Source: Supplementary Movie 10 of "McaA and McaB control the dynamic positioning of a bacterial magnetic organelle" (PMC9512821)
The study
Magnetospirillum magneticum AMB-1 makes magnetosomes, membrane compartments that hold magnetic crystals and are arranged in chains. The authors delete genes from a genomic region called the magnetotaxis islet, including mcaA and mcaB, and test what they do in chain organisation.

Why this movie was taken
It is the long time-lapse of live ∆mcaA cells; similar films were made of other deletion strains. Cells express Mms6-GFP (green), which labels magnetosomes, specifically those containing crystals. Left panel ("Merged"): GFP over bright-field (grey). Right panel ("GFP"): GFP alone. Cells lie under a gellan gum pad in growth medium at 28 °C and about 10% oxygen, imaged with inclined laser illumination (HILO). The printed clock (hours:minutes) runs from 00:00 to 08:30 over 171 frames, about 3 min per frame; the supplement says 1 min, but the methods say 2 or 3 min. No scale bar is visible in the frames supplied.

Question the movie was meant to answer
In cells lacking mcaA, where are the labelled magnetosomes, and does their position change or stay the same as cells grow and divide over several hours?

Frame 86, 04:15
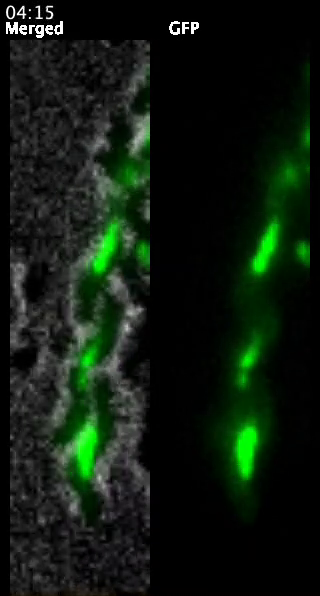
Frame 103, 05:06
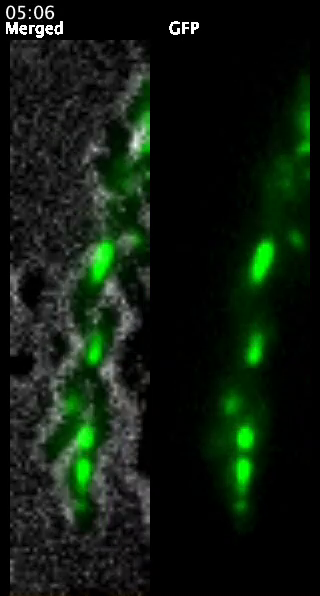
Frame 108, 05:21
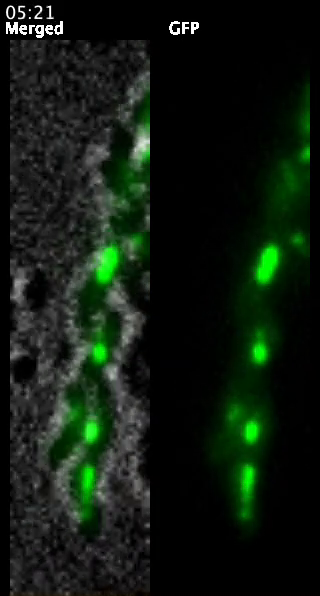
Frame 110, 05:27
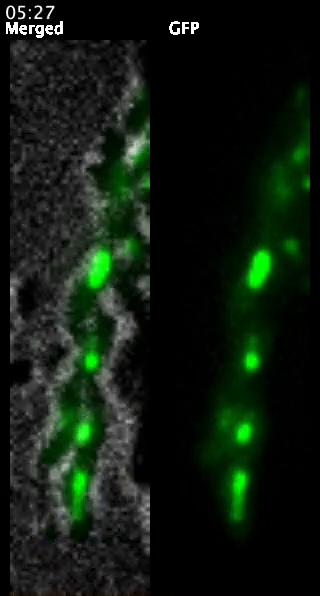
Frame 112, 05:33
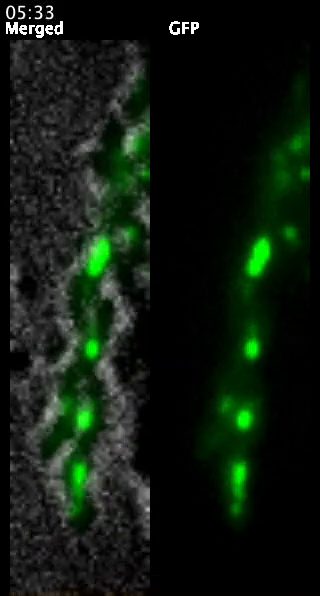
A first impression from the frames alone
All three groups reorganise within about 45 minutes after some four quieter hours. Seen: between 04:21 and 04:36 the middle group's smaller focus draws clear and moves into the arm. In the same window the upper-to-middle gap shortens clearly, and the upper group begins to change from a long rod to a shorter, wider oval. The lower group then breaks between about 04:48 and 05:06. The notes treat the two splits separately and put the upper change down to packing or tilt. Inference: near-simultaneous change in neighbouring cells after a long quiet period suggests a shared trigger. It could be sister cells at the same cell-cycle stage, or one mechanical release, since offset cell ends become visible between the upper and middle groups just beforehand, at 04:15. If cell-cycle timing sets it, chain splitting in ∆mcaA would be a scheduled event, not continuous drift. If it is mechanical, part of the apparent magnetosome dynamics would be cells rolling or slipping.

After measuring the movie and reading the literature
Magnetosome clusters split at separate times
Three neighbouring bacteria lacking mcaA seemed to rearrange their magnetic organelles together, but the three clusters split at three different times over almost three hours, and the clearest split is the known one at cell division that the paper already shows for this very cell.

Cells lacking mcaA hold their crystal-bearing magnetosomes in one mid-cell cluster that is shared between daughters. The first reader saw three neighbouring clusters change within 45 minutes and suspected one trigger.

The individual changes are real. After bright-field registration, the middle group resolves into two peaks at frame 85 (04:12) and the lower at frame 97 (04:48). The gap between upper and middle groups narrows and the upper rod becomes shorter and rounder. The common onset fails. Fits start the upper change and gap closure at frames 66-71 (03:15-03:30); the middle rod turns from lengthening to shortening at frame 60; the lower group drifts from the start; and the upper cluster itself splits only at frame 142 (07:03). Two of three splits lie near the claimed window, and a pair that close arises by chance 38% of the time.

The lower split is already published. Brightness changes in Movie 7 match this movie from frame 84 (r=0.92), in both halves separately, and the pictures agree. Fig. 8c therefore shows the lower cell, and its division mark falls at frame 98. Movie 7 is not an independent repeat. Text and figure describe this event: midcell until division, then movement into both daughters.

The 'arm' is the lower end of the middle cell, lying beside the lower cell by about frame 41. The upper cell's end passes the middle cell around frames 79-87. Bright-field sharpness stays steady, and the measure does detect an imposed blur.

Only one other movie tests timing between neighbours: in Movie 9 (dMIS) two touching cells split about eight hours apart. Movie 6 is an excerpt of Movie 9. Movie 5 (wild type) shows static foci with one abrupt kink of the cell pair just after division. That supports a mechanical contribution in general, though not a shared one here.

Evidence against my reading: the middle and lower splits are 36 minutes apart; the middle and upper shape changes begin within about 11 frames of each other; and the middle focus makes its largest move at frames 100-107 as the lower group opens. Weak synchrony or local contact effects remain possible.

Verdict: separately timed cluster splitting, about 80% likely. Division is marked by the authors for one of three cells and inferred for two. Tilt and septation cannot be tested without z-stacks and a membrane marker. Clipping and bleaching limit trust in rod shape.

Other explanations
1. Related cells at a similar cell-cycle stage, for the middle and lower pair only (about 12%). For: end-to-end cells, 36 min apart. Against: upper splits over two hours later; P=0.38 for such a pair by chance; Movie 9 neighbours about 8 h apart. Pedigree unknown.
2. One mechanical release or roll behind all three (about 5%). For: the middle focus moves about 17 px in frames 100-107 as the lower group opens; in WT Movie 5 the cell pair kinks between frames 65 and 66, just after time zero, shifting foci in one frame, so snap-like shifts do happen. Against: overlap here starts by about frame 41 and grows gradually; onsets differ. A local mechanical part in the upper gap and rod change is quite possible (about 40%) and is not excluded.
3. Focus, stage or display artefact (about 3%). For: clipping and bleaching; out-of-plane tilt of the rod untested. Against: sharpness steady against a positive control; splits persist to the end.

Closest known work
PMC9512821 (source, opened): nearest; same movie and, for the lower cell, the same event in Fig. 8c. What is left: onset times for the other two cells and the finding that Movie 7 is an excerpt of Movie 10.
PMC5059902 (opened): M. gryphiswaldense wild type; chains partition at midcell and move into daughters at 18.4 nm/min over about 61 min, mostly before cytokinesis completes. Same kind of event, other species.
PMC5550748 (opened): wild-type AMB-1, same microscopy; magnetosomes static through division; labelled cells double in 6-10 h. Contrast case.
PMC13170167 (opened by keyword): McaA/McaB and MamK; nothing on timing between cells in the passages found.
PMC6414705: seen in search only.

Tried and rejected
Duplicate frames: none. Focus step: none, with blur as positive control. Single-blob tracking of the lower group jumps between daughters after the split, so peak pairs were used. Extrapolating to zero separation gave frames 76, 91 and 124; separation is not linear, so first resolved frames are reported, though the order and spread are alike. Template matching did not place Movie 7 (all scores near 0.68); brightness matching did. Dating septation from a bright-field axis kymograph failed because cells overlap. My first submission misnamed some movies and said WT was not opened; corrected here.

